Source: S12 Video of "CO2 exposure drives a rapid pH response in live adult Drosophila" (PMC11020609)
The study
The authors image a genetically encoded pH sensor through the ventral abdominal cuticle of living, intact adult female Drosophila, glued and slightly flattened on a glass-bottom dish, and expose them to CO2. They compare control flies with flies lacking the Imaginal disc growth factors (Idgfs).

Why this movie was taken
It is one of 11 control flies (y w;; tpHusion) in the comparison. The sensor tpHusion is expressed ubiquitously from a tubulin promoter and tethered to the plasma membrane. It joins superecliptic pHluorin (green, brighter at higher pH) to FusionRed (magenta, relatively insensitive to pH). Single merged confocal view of an egg chamber; the yellow outline marks the region of main-body follicle cells where mean intensity was measured in each channel. 100% CO2 was turned on at 1 min and off at 2 min. Frames are 15 s apart, with a printed clock from 00:00 to 10:00 min:sec. Scale bar 50 µm.

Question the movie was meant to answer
Does intracellular pH in the follicle cells change when a living fly is exposed to CO2, and if so, with what time course?

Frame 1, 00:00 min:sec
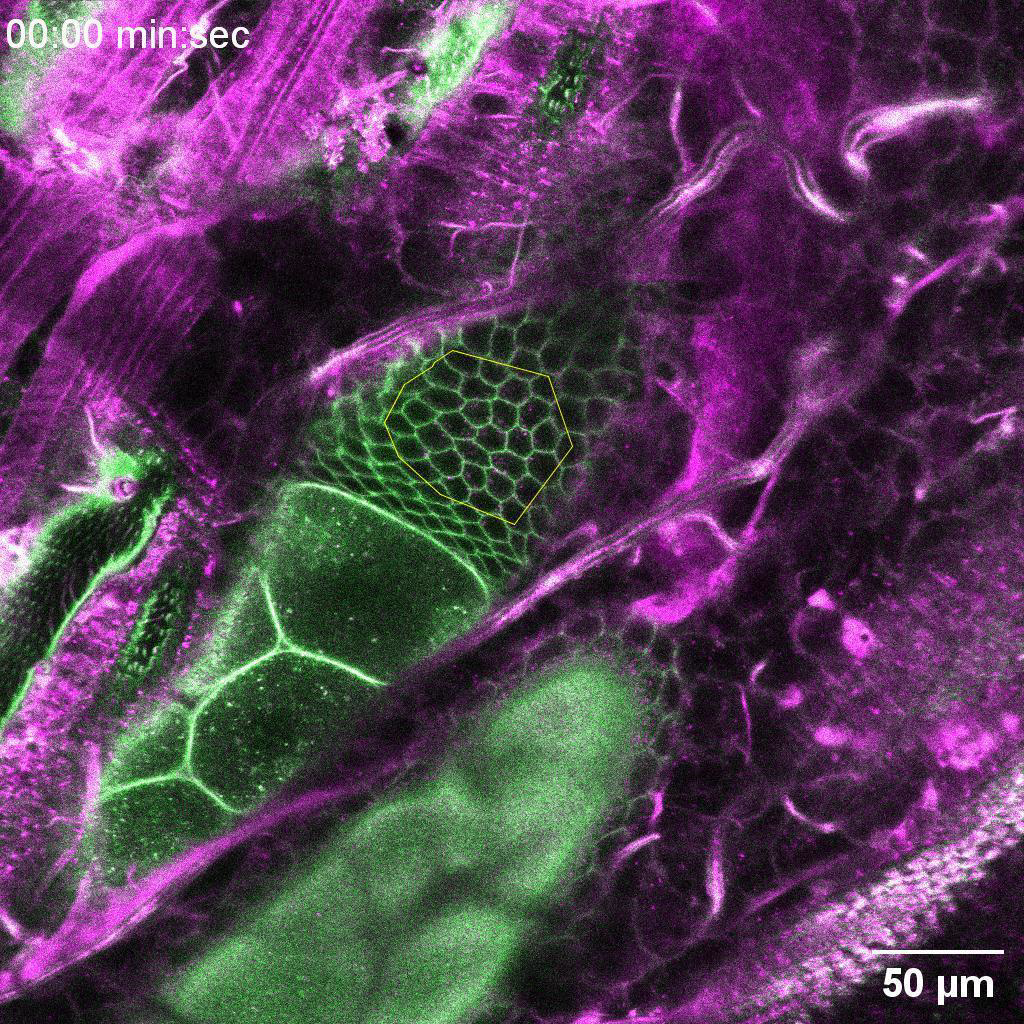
An ovarian egg chamber is developing inside a living female, where a follicular epithelium encloses the germline. Large nurse cells, whose shared membranes meet in three-way junctions, supply the oocyte with RNA, protein and organelles. Main-body follicle cells cover the oocyte in a polygonal sheet, and the cells beside the nurse-cell boundary are narrower and more closely packed. This arrangement suggests about stage 10, when follicle cells elsewhere are known to support yolk uptake and begin making eggshell. Striated muscle and branching, probably tracheal, tubes surround the chamber.

Follicle cells normally hold cytosolic pH steady through buffering and membrane transport of acid and bicarbonate. CO2 should challenge that control: it can enter through the tracheae, cross membranes and hydrate to carbonic acid, releasing protons. Membrane-tethered pHluorin would then dim, while FusionRed should change less and serve as the reference.

At 00:00, a minute before CO2, the system is at baseline. pHluorin clearly outlines follicle and nurse cells, consistent with a cytosol that is not strongly acidified, although one merged frame cannot give an absolute pH. FusionRed-channel signal dominates in muscle, but expression, depth and autofluorescence could contribute, so each tissue is best compared with itself over time.

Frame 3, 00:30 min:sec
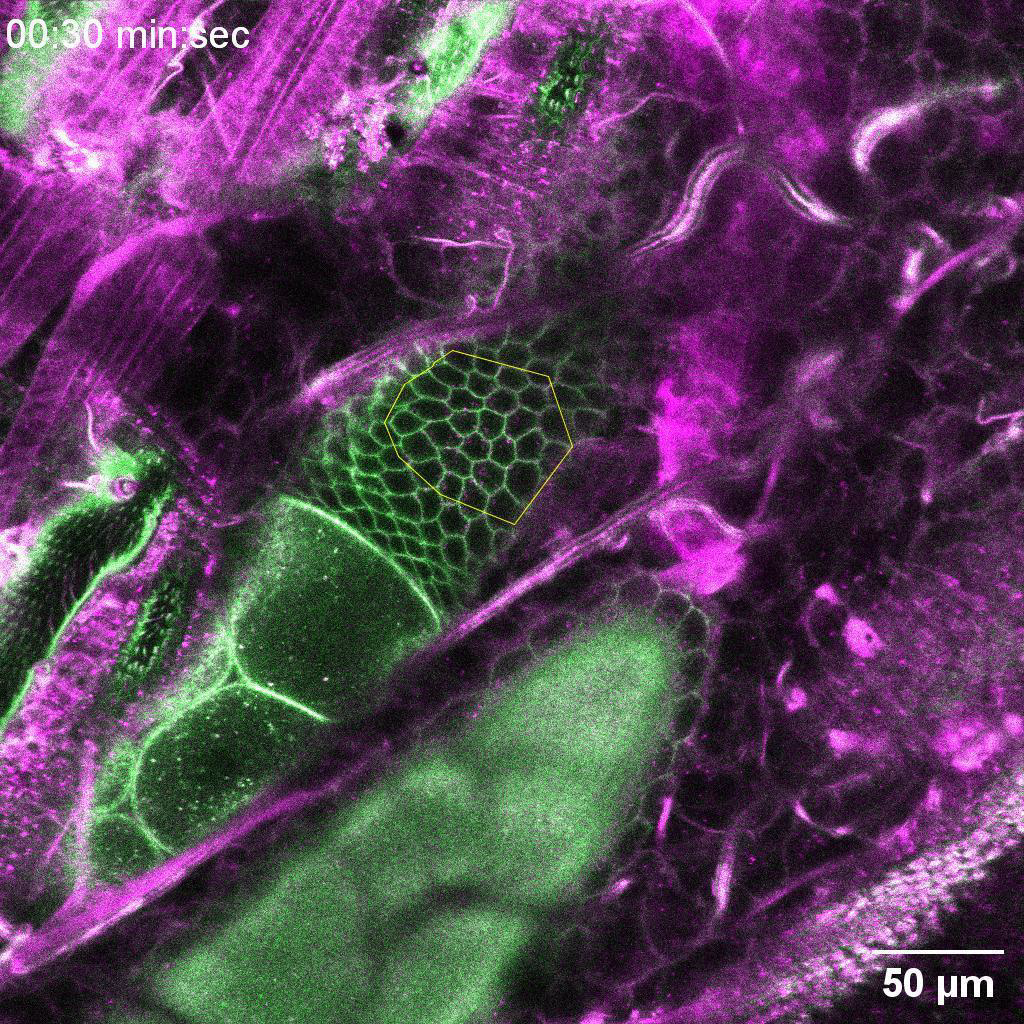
Before CO2 arrives, the follicle cells hold their pH while the ovary moves around them. pHluorin still outlines them about as brightly relative to FusionRed, with no dimming beyond what refocusing could cause, so there is no sign of acid-base drift.

The egg chamber slides toward its nurse-cell end, carrying follicle and nurse cells together, while the neighbouring chamber advances the opposite way and its surrounding follicle cells come into view. The body-wall muscle barely moves, so this is internal motility rather than a shift of the whole fly. Rhythmic contraction of the ovariole and ovary muscle sheaths is the likely motor. Gut movement could also push the chambers, but their opposite motion fits independently contracting ovarioles well.

Cells beside the nurse-cell boundary now look broader, so their earlier narrowness partly reflected a tilted view. The measured region stays put while cells pass beneath it, so it reports a sheet average rather than the same cells.

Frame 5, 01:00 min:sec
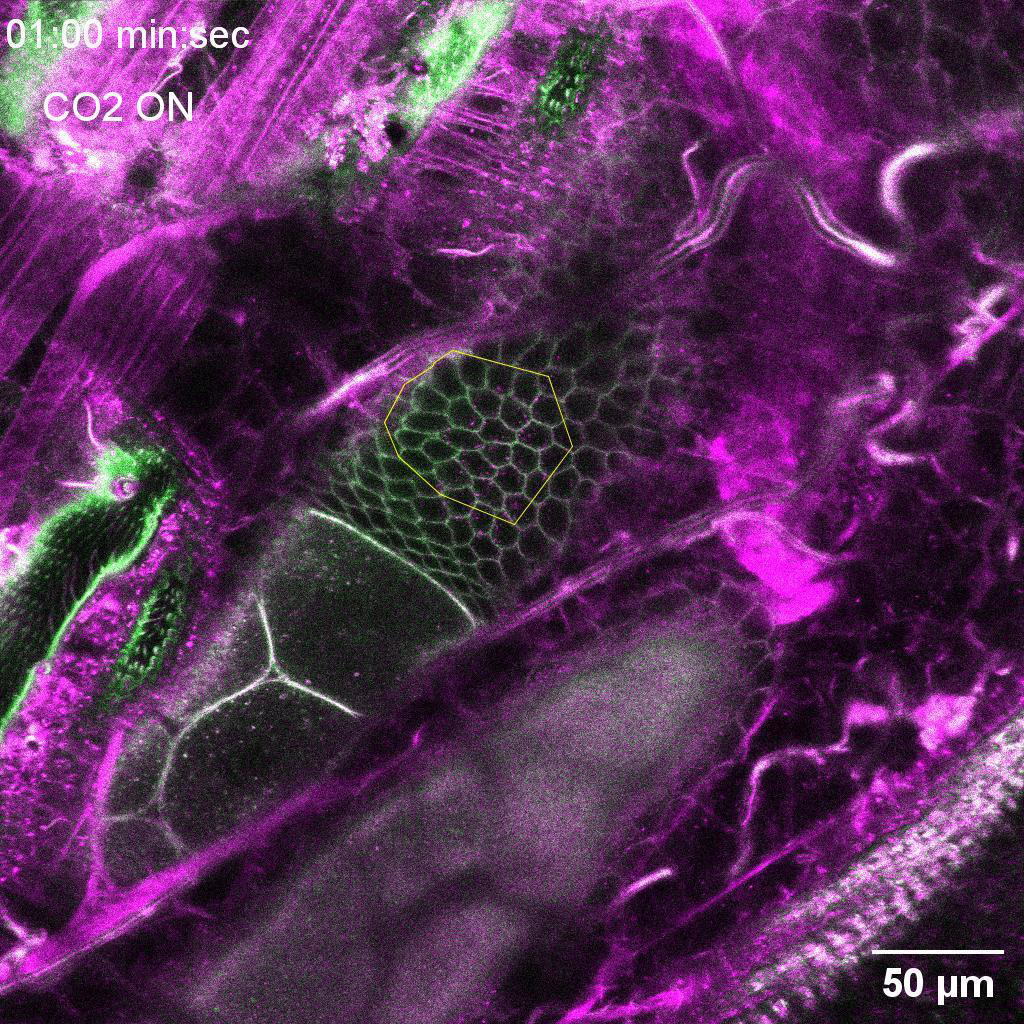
CO2 has begun acidifying the ovary. In the follicle sheet pHluorin falls by about a fifth to a third while FusionRed still outlines the membranes at full strength; refocusing should dim both reporters, so protons are the better explanation. CO2 probably reaches the tissue through tracheae and crosses membranes, and its hydration, likely sped by carbonic anhydrase, releases acid faster than buffers and transporters can absorb it.

The cells still held their pH at 00:45, so the drop appears within one 15-second interval. Nurse-cell membranes lose about two fifths of their pHluorin relative to FusionRed and the neighbouring chamber more than half, which points to a shared gas challenge. Follicle cells nearer the nurse cells still look richer in pHluorin than posterior ones, but they started richer and have lost at least as large a fraction, so nothing suggests that they are protected. A confocal frame is scanned line by line while pH falls, so these differences between tissues may partly be differences in scan time. The spiny, probably cuticular structures stay bright in the pHluorin channel, arguing against a general loss of detection.

Both chambers also lurch toward the measured chamber's posterior, by roughly 15–20 µm, while much of the body-wall muscle stays put. Abdominal, ovary or gut contraction could push them. One jump cannot show that CO2 triggered it, but movement also surges within about 15 s of CO2 onset in several other control flies of this study.

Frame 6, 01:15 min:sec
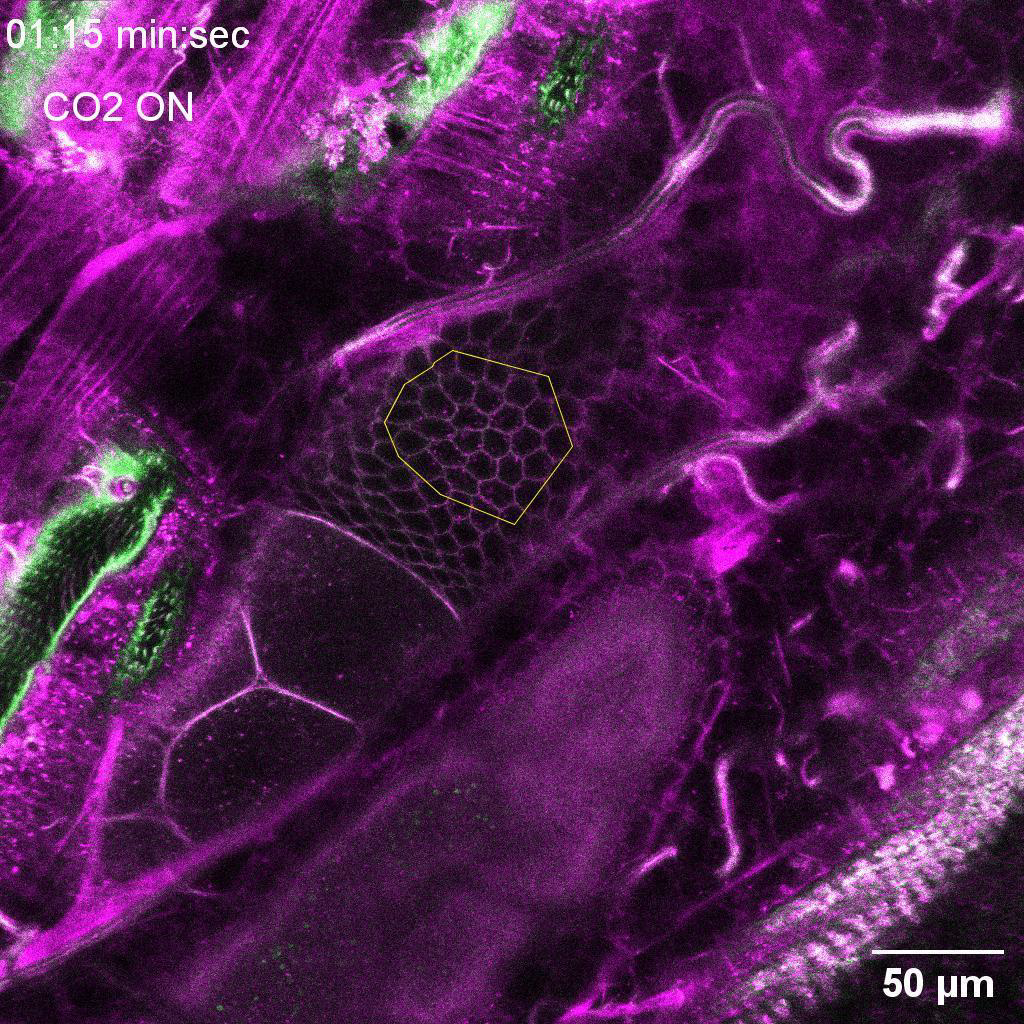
CO2 loading now outpaces acid-base control across the whole follicular sheet. pHluorin along the follicle-cell membranes has fallen to about a third of its starting level while FusionRed, nearly unchanged, still traces the polygons. Cells nearer the nurse cells have dimmed by at least as much as those further posterior, so the acid load reaches the whole sheet together. Nurse-cell membranes have fallen in parallel, to between a quarter and a third, and the neighbouring chamber also shifts toward FusionRed, so germline and epithelium share the acid load. The spiny cuticle stays bright, probably through autofluorescence.

Superecliptic pHluorin is known to become nearly dark in acid, so as its signal falls it reports further acidification less and less well. The intact cell outlines give no sign of rupture or epithelial breakdown.

The measured chamber slides back about 6–7 µm toward its nurse-cell end, partly reversing the last lurch, while the neighbour's tip moves some 16 µm sideways toward it and the body-wall muscle barely moves. Some internal motility, from ovary, gut or abdomen, evidently persists early in CO2 exposure.

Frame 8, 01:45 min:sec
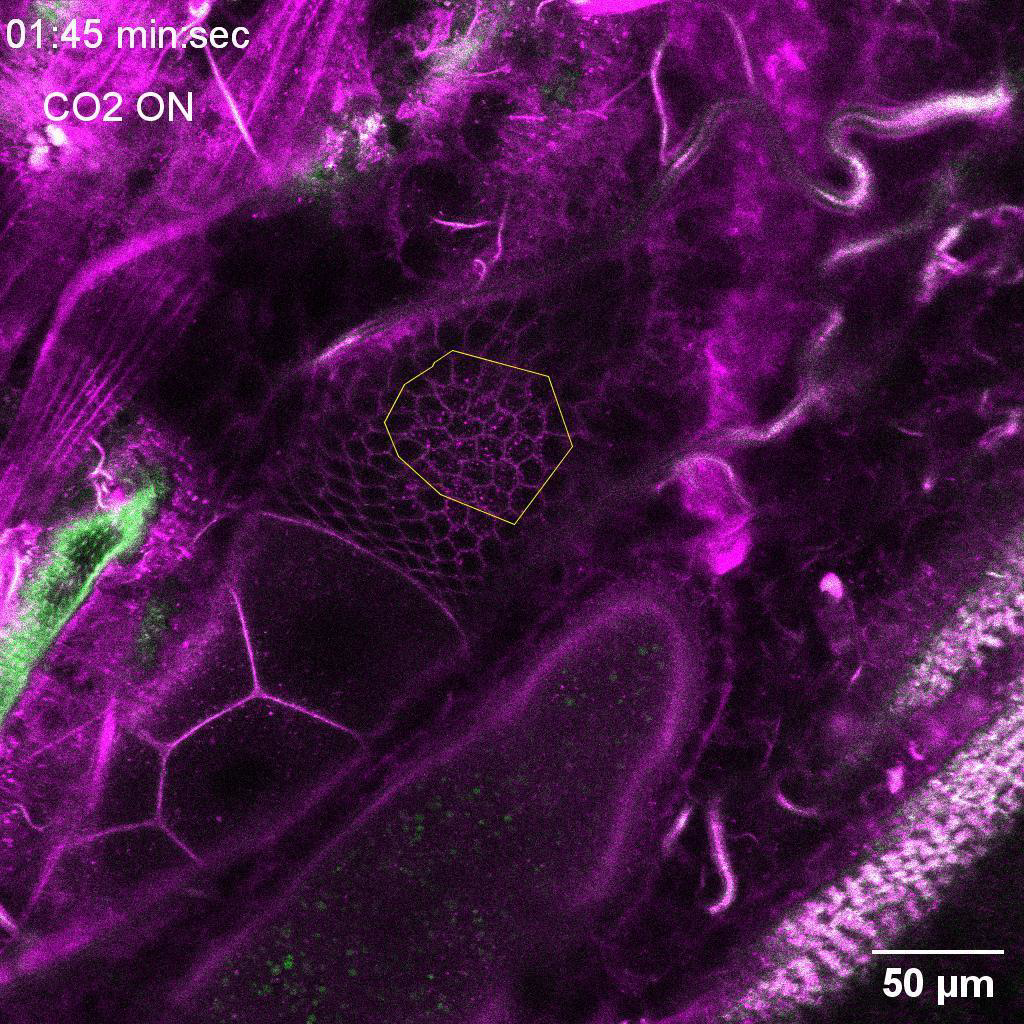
The follicle cells acidify further under continued CO2, but the fall is now flattening. pHluorin relative to FusionRed drops from about 35% of its starting value at 01:15 to 24% at 01:30 and 21% at 01:45, with no sign of recovery. Acid entry and removal may be approaching balance, or the probe may be nearing its floor and hiding a further fall. Nurse-cell membranes lose pHluorin along much the same course, so the germline and epithelium acidify together rather than one after the other.

The chambers now slide only a few micrometres, far less than in the earlier lurches. CO2 may be quieting muscle. A pause between contractions is also possible, but organ movement subsides in the same phase of CO2 exposure in other control flies of this study.

The optical section now lies deeper in the tissue: the cuticle fades and the neighbouring oocyte shows a smooth rim, inside its follicle cells, around granular contents. The granules keep their pHluorin-channel signal in CO2, as autofluorescent yolk would. FusionRed puncta inside the follicle cells are therefore probably endosomes or lysosomes coming into view, where pHluorin would be quenched even without CO2; CO2-driven internalisation is not established.

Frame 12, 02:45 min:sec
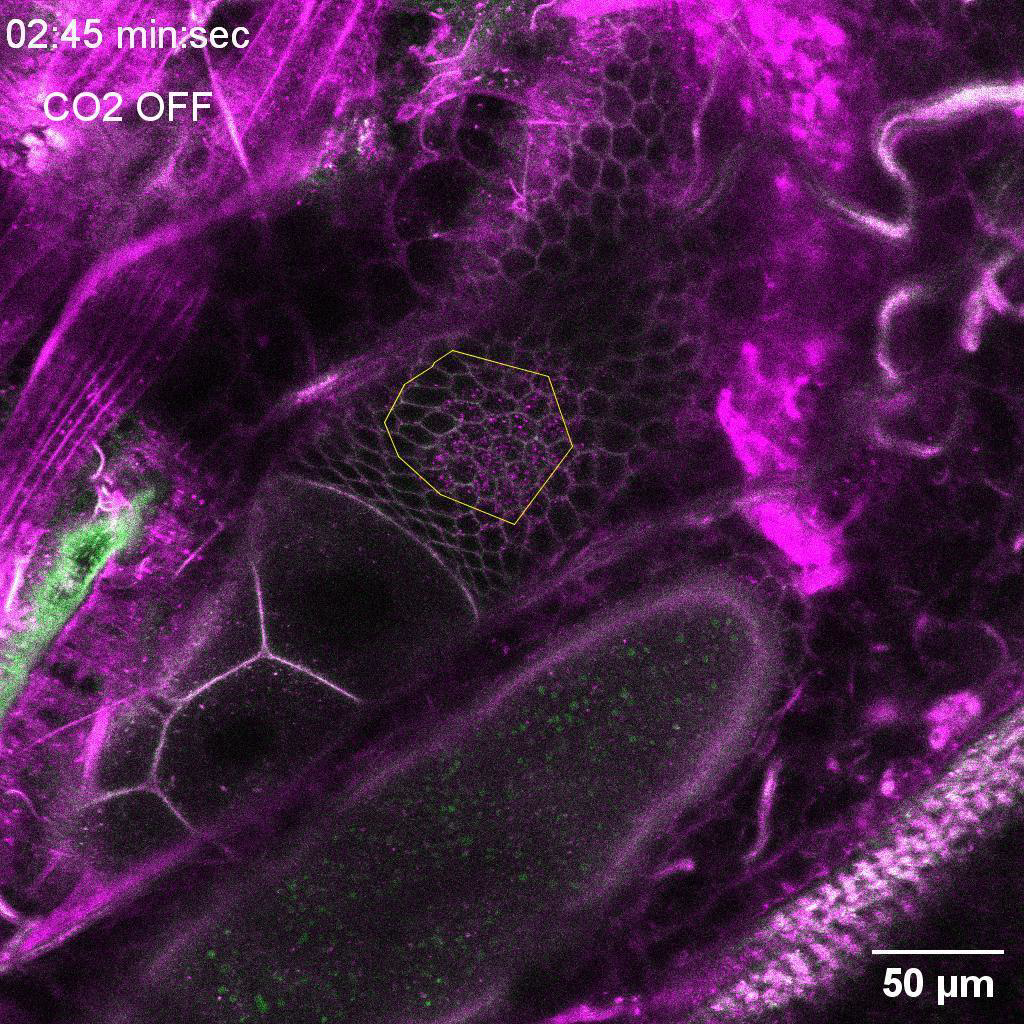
The follicle cells are shedding their acid load. pHluorin relative to FusionRed is lowest at 01:45–02:00, about 21% of its starting value, and has already turned upward by 02:15, within 15 s of CO2 being switched off. It reaches about a quarter at 02:15, a third at 02:30 and over two fifths at 02:45, when it visibly outlines the sheet again. As CO2 leaves, probably through the tracheae, bicarbonate and protons can recombine into CO2 and water, so much of this rise in pH could be passive, with transporters helping. So prompt a turn leaves little room for a long washout delay.

Nurse-cell membranes and nearby follicle cells of another chamber regain pHluorin over the same interval, fitting shared CO2 clearance. Recovery is partial: the middle of the measured region remains FusionRed-rich. Its puncta stay FusionRed-dominated while surrounding membranes recover, strengthening the case for acidic endosomes or lysosomes.

The chambers drift only about 5 µm per frame or less until 02:30. Then the neighbour lurches roughly 25–30 µm, mostly posteriorly, the measured chamber follows by about 11 µm and the tissue behind them moves as far as the neighbour, while the body-wall muscle holds still. Motility returning after CO2 removal fits relief of muscle suppression, and a burst between about 02:15 and 02:45 occurs in several other control flies too.

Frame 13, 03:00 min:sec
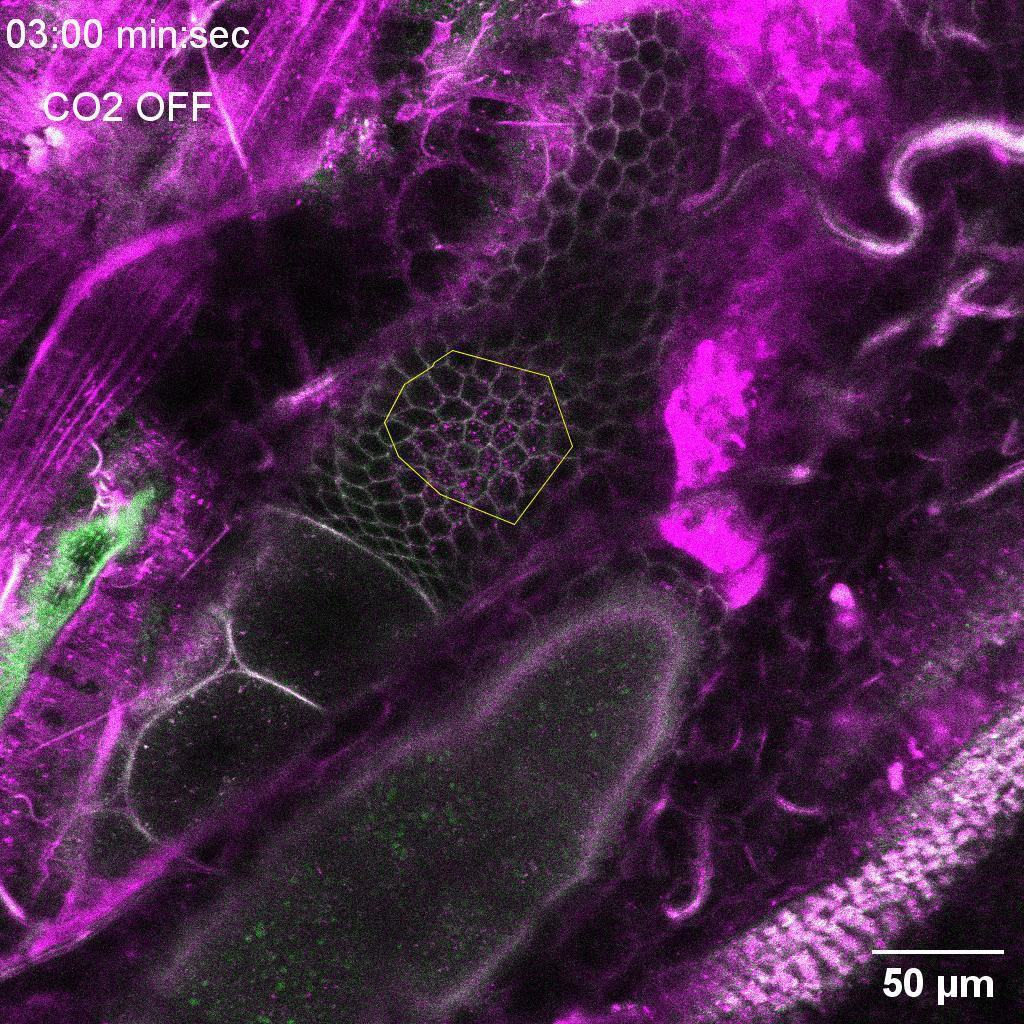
The follicle cells keep clearing acid a minute after CO2 was switched off. pHluorin now outlines the measured sheet more evenly, including cells in its middle, and the narrow cells beside the nurse cells and another chamber's follicle cells also show it clearly. Residual CO2 is probably still leaving while bicarbonate recombines with protons and transporters finish the correction. Part of the evenness could come from a slightly different focal depth, since fewer puncta are visible, so the FusionRed-rich middle at 02:45 need not have meant slower recovery there. The remaining puncta stay FusionRed-dominated, as expected of acidic organelles.

Internal motility is vigorous again. The neighbouring chamber slides back roughly 25–30 µm toward its anterior end, largely reversing its last lurch, and the measured chamber follows by about half that. The strongly FusionRed-channel tissue behind them moves the same way and probable tracheae shift too, while the body-wall muscle holds still. This favours an ovary-, oviduct- or gut-level contraction here over independent ovariole contractions.

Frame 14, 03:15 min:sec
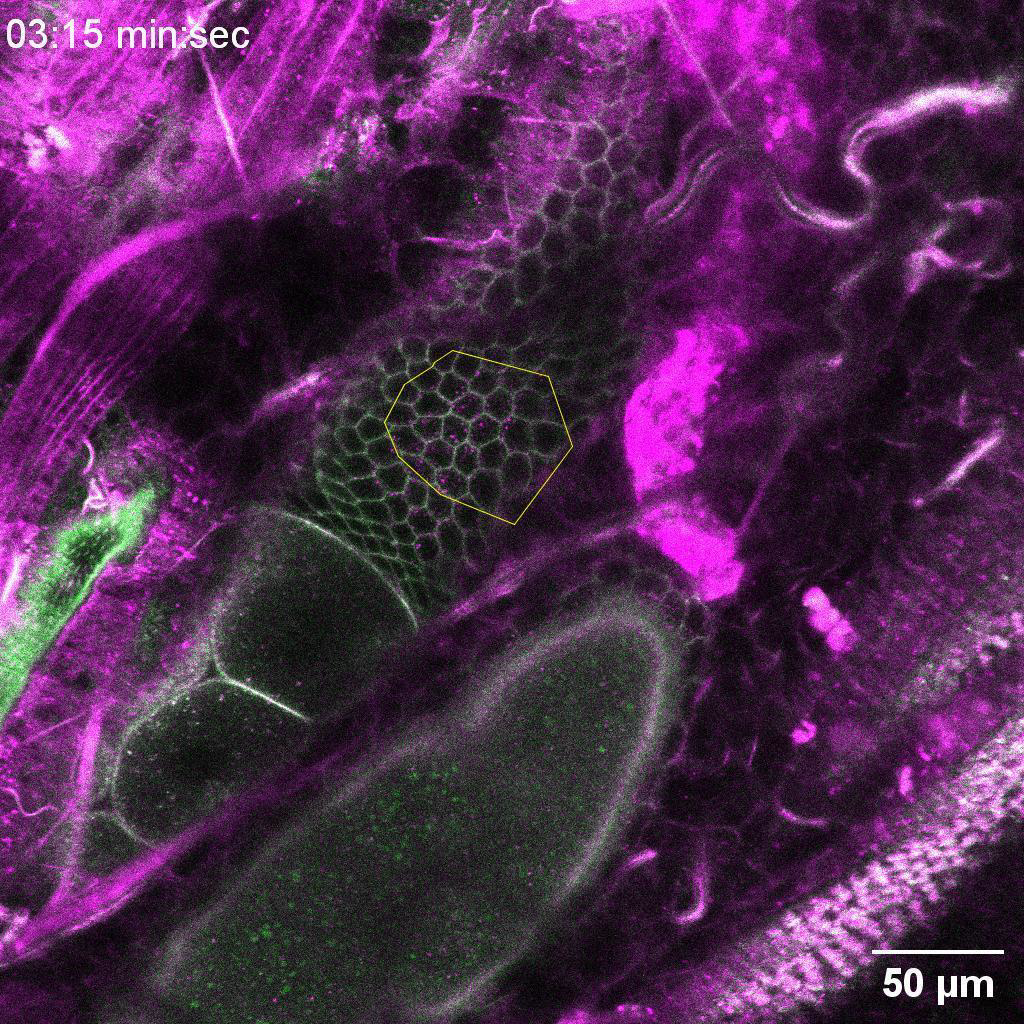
The follicle cells continue to recover from the acid load. pHluorin now outlines the measured sheet more strongly relative to FusionRed, most clearly in the narrow cells beside the nurse cells, and those outlines have tipped from nearly balanced to pHluorin-rich. Fewer FusionRed puncta are in view, so the focal plane has probably shifted, but refocusing alone should not change the reporter balance within the same membranes so much. CO2 washout and acid extrusion are probably both still contributing. In other cells, bicarbonate retained after a CO2 pulse, or acid extruded during it, can push pH above baseline; one merged frame cannot show whether that is starting here.

The organs keep moving the same way, but more slowly. Both chambers slide about another 7–8 µm anteriorly, while the FusionRed-rich tissue behind them and nearby probable tracheae move about 15 µm, and the body-wall muscle holds still. The greater movement behind the chambers fits a push or pull originating there, probably from oviduct or gut muscle.

